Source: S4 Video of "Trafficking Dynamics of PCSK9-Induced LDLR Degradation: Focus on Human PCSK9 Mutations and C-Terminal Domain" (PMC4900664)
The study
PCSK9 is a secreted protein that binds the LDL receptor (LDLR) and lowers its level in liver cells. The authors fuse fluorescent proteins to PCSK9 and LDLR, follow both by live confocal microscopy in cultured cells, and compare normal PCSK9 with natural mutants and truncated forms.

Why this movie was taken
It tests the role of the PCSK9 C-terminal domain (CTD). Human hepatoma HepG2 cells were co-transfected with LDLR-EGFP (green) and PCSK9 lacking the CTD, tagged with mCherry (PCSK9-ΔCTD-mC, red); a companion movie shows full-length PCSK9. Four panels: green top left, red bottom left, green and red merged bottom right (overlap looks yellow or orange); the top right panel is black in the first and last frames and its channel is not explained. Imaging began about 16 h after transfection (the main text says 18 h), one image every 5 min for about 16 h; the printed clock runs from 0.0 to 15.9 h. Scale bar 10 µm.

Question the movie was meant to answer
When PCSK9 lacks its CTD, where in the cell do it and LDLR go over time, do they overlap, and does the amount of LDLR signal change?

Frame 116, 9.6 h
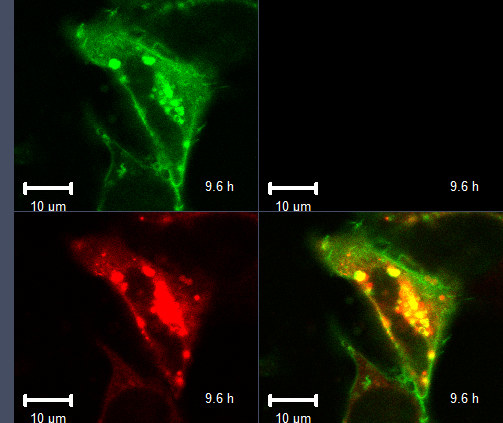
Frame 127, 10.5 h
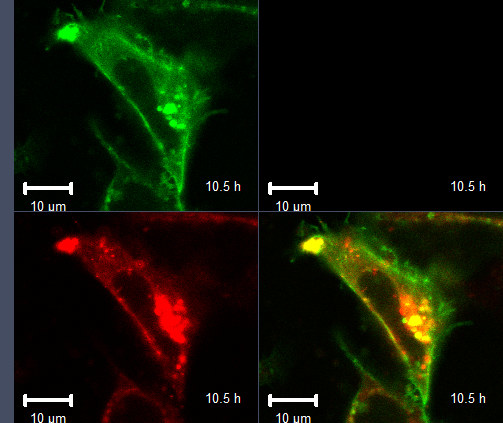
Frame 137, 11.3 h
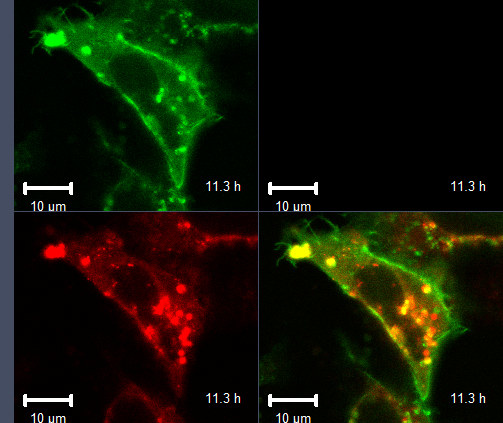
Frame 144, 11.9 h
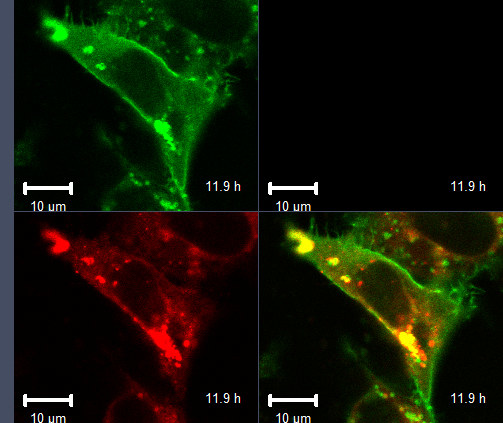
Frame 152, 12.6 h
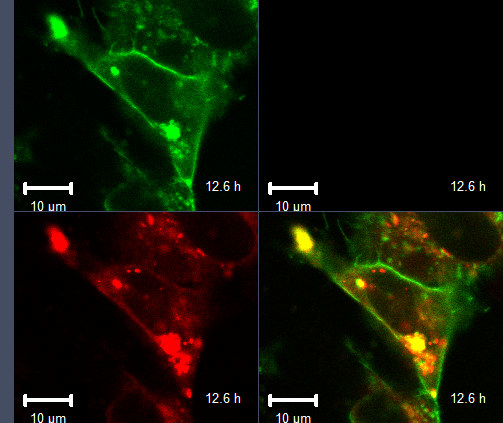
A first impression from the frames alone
Large PCSK9-ΔCTD/LDLR bodies move to one tip and are left outside the cell body in an exopher-like or shed-fragment-like plug. Seen: two large bodies carrying both proteins flank the nucleus at 9.6 h, and by 10.0 h a single bright plug fills the tip. The cell body then withdraws from about 12.3 h, leaving the plug on a neck that thins to a beaded thread by 13.3 h. The plug is still there at 15.9 h. Known from other work: some stressed cells push organelles and aggregates into micrometre-sized fragments joined by a stalk, and migrating cells leave membrane remnants on retraction fibres. Inference: a cell overloaded with receptor and truncated PCSK9 may be unloading late endosomes or lysosomes in bulk, a way of losing cellular LDLR without degrading it. Passive stranding in a retracting tail is the simpler alternative. The fact that the cargo arrives more than 2 h before the retraction makes the order worth testing. No detachment is visible.

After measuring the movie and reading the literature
Receptor-filled compartments gather in a cell's tip
In one liver-cancer cell, large compartments holding the LDL receptor and a truncated PCSK9 moved into one tip more than two hours before the cell drew back, and the bright tip then stayed out on a faint extension with no visible detachment.

What cannot be tested comes first. These movies have one plane, no membrane or lysosome marker and no bleaching, so continuity, organelle type and motor remain inferred. The case is one plug, in one cell, in one movie; none of the three other movies opened repeats it.

A HepG2 cell expressing LDLR-EGFP and PCSK9 without its C-terminal domain builds very large compartments containing both proteins. The first reader suggested that two of them were expelled in bulk through a tip.

The movement is real. Two bodies beside the nucleus at frame 116 reach the far tip and join by frame 121. The order is also right: withdrawal begins around frame 149, more than two hours later. Strict passive trapping therefore fails. The plug gives up some signal early, receives another body around frame 137, and splits and re-forms during frames 145-150.

The thinning thread does not hold as described. With brightness raised, the neck goes out of focus and a broad faint sheet later appears there: green falls to 17 at frame 166 and climbs to 49 at frame 186, over a background of 4-5. The best plug-to-body path never reaches background in the frames sampled. One stalk body approaches the plug, without seen merging; another apparently rejoins the cell.

Some measurements count against an open, living connection. Red at the weakest link falls close to background, plug signal is flat after 13 h, nothing large returns in 3.5 h, and haze or a neighbouring cell could supply part of the sheet.

With full-length PCSK9, in the one tip followed, small bodies visit and are back before the tip thins to an empty fibre. With D374Y supplied from medium, one small tip bead stays attached as its protrusion thickens, although overall brightness also rises. With so few cells the difference cannot be assigned to the missing domain.

The best reading, at about 70%, is ordinary outward transport into a tip left at the end of an attached extension. Lysosomes gathering at cell edges are known; migrasomes, the nearest known structure, and exophers differ in origin, size or separation. Loss of receptor from the cell is not shown. What is new is the cargo and one timed example.

Fig 5B displays the plug at 12 and 16 h without comment; the text found mentions only punctate co-localisation. A smaller fall in the plug's green/red ratio is a weak lead, limited by saturation and mixing.

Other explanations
(a) Exopher-like or bulk expulsion (about 7%). For: about 4 um, stalk, organelle-like cargo, cargo before withdrawal, no recovery in 3.5 h. Against: no separation, connection re-widens, 1 body apparently returns, most bright cargo stays in the cell until about 14 h, and the plug fills an existing tip with filopodia. Needs shedding, membrane dye and medium blots; none available.
(b) Migrasome or retraction-fibre remnant (about 8%). For: end of a withdrawing extension; motor-driven loading is known. Against: plug was bright before retraction, whereas migrasomes arise on fibres; size exceeds the 0.5-3 um in the review opened. Needs a tetraspanin marker.
(c) Purely passive stranding (about 8%): its strict form fails because cargo arrived more than 2 h earlier; it survives as the second half of the best reading.
(d) Display, splice or focus artefact (about 5%). Against: no splice in frame differences; plug is in both channels and in Fig 5B. For: focus explains the thread-like neck.

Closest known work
Nearest opened: PMC11473597 (passages), migrasome review. Same: cargo-bearing bodies at ends of retraction fibres, motor-driven loading, attachment for hours, late endosomal markers cited. Differs: form on fibres, 0.5-3 um, no LDLR/PCSK9 in the passages read. PMC3240744 (opened, passages): Arl8/SKIP/kinesin-1 move lysosomes to the periphery, measured at corners of patterned cells; differs: forced by overexpression of those factors, no stalk described. PMC11386954 (opened, passages): exophers from C. elegans neurons, with enlarged lysosomes under mCherry overexpression; differs: in vivo, contents passed to neighbours. PMC9926842: search result only, not opened. Searches for LDLR or PCSK9 released in large vesicles gave no matching report. Left as new: only the cargo (LDLR with PCSK9-dCTD) and this one timed example in HepG2.

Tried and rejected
First plug tracker followed cell-body objects before f161; those rows are discarded and a check used. Gap values in a check before f155 are not valid (3.0 um floor from the mask, then mis-segmentation at 21-22 um), so withdrawal onset rests on the pictures. A static beaded thread was rejected after a check. The late rise in plug share was rejected as continued loading, since plug signal is flat. No splice or repeat seen near the event.

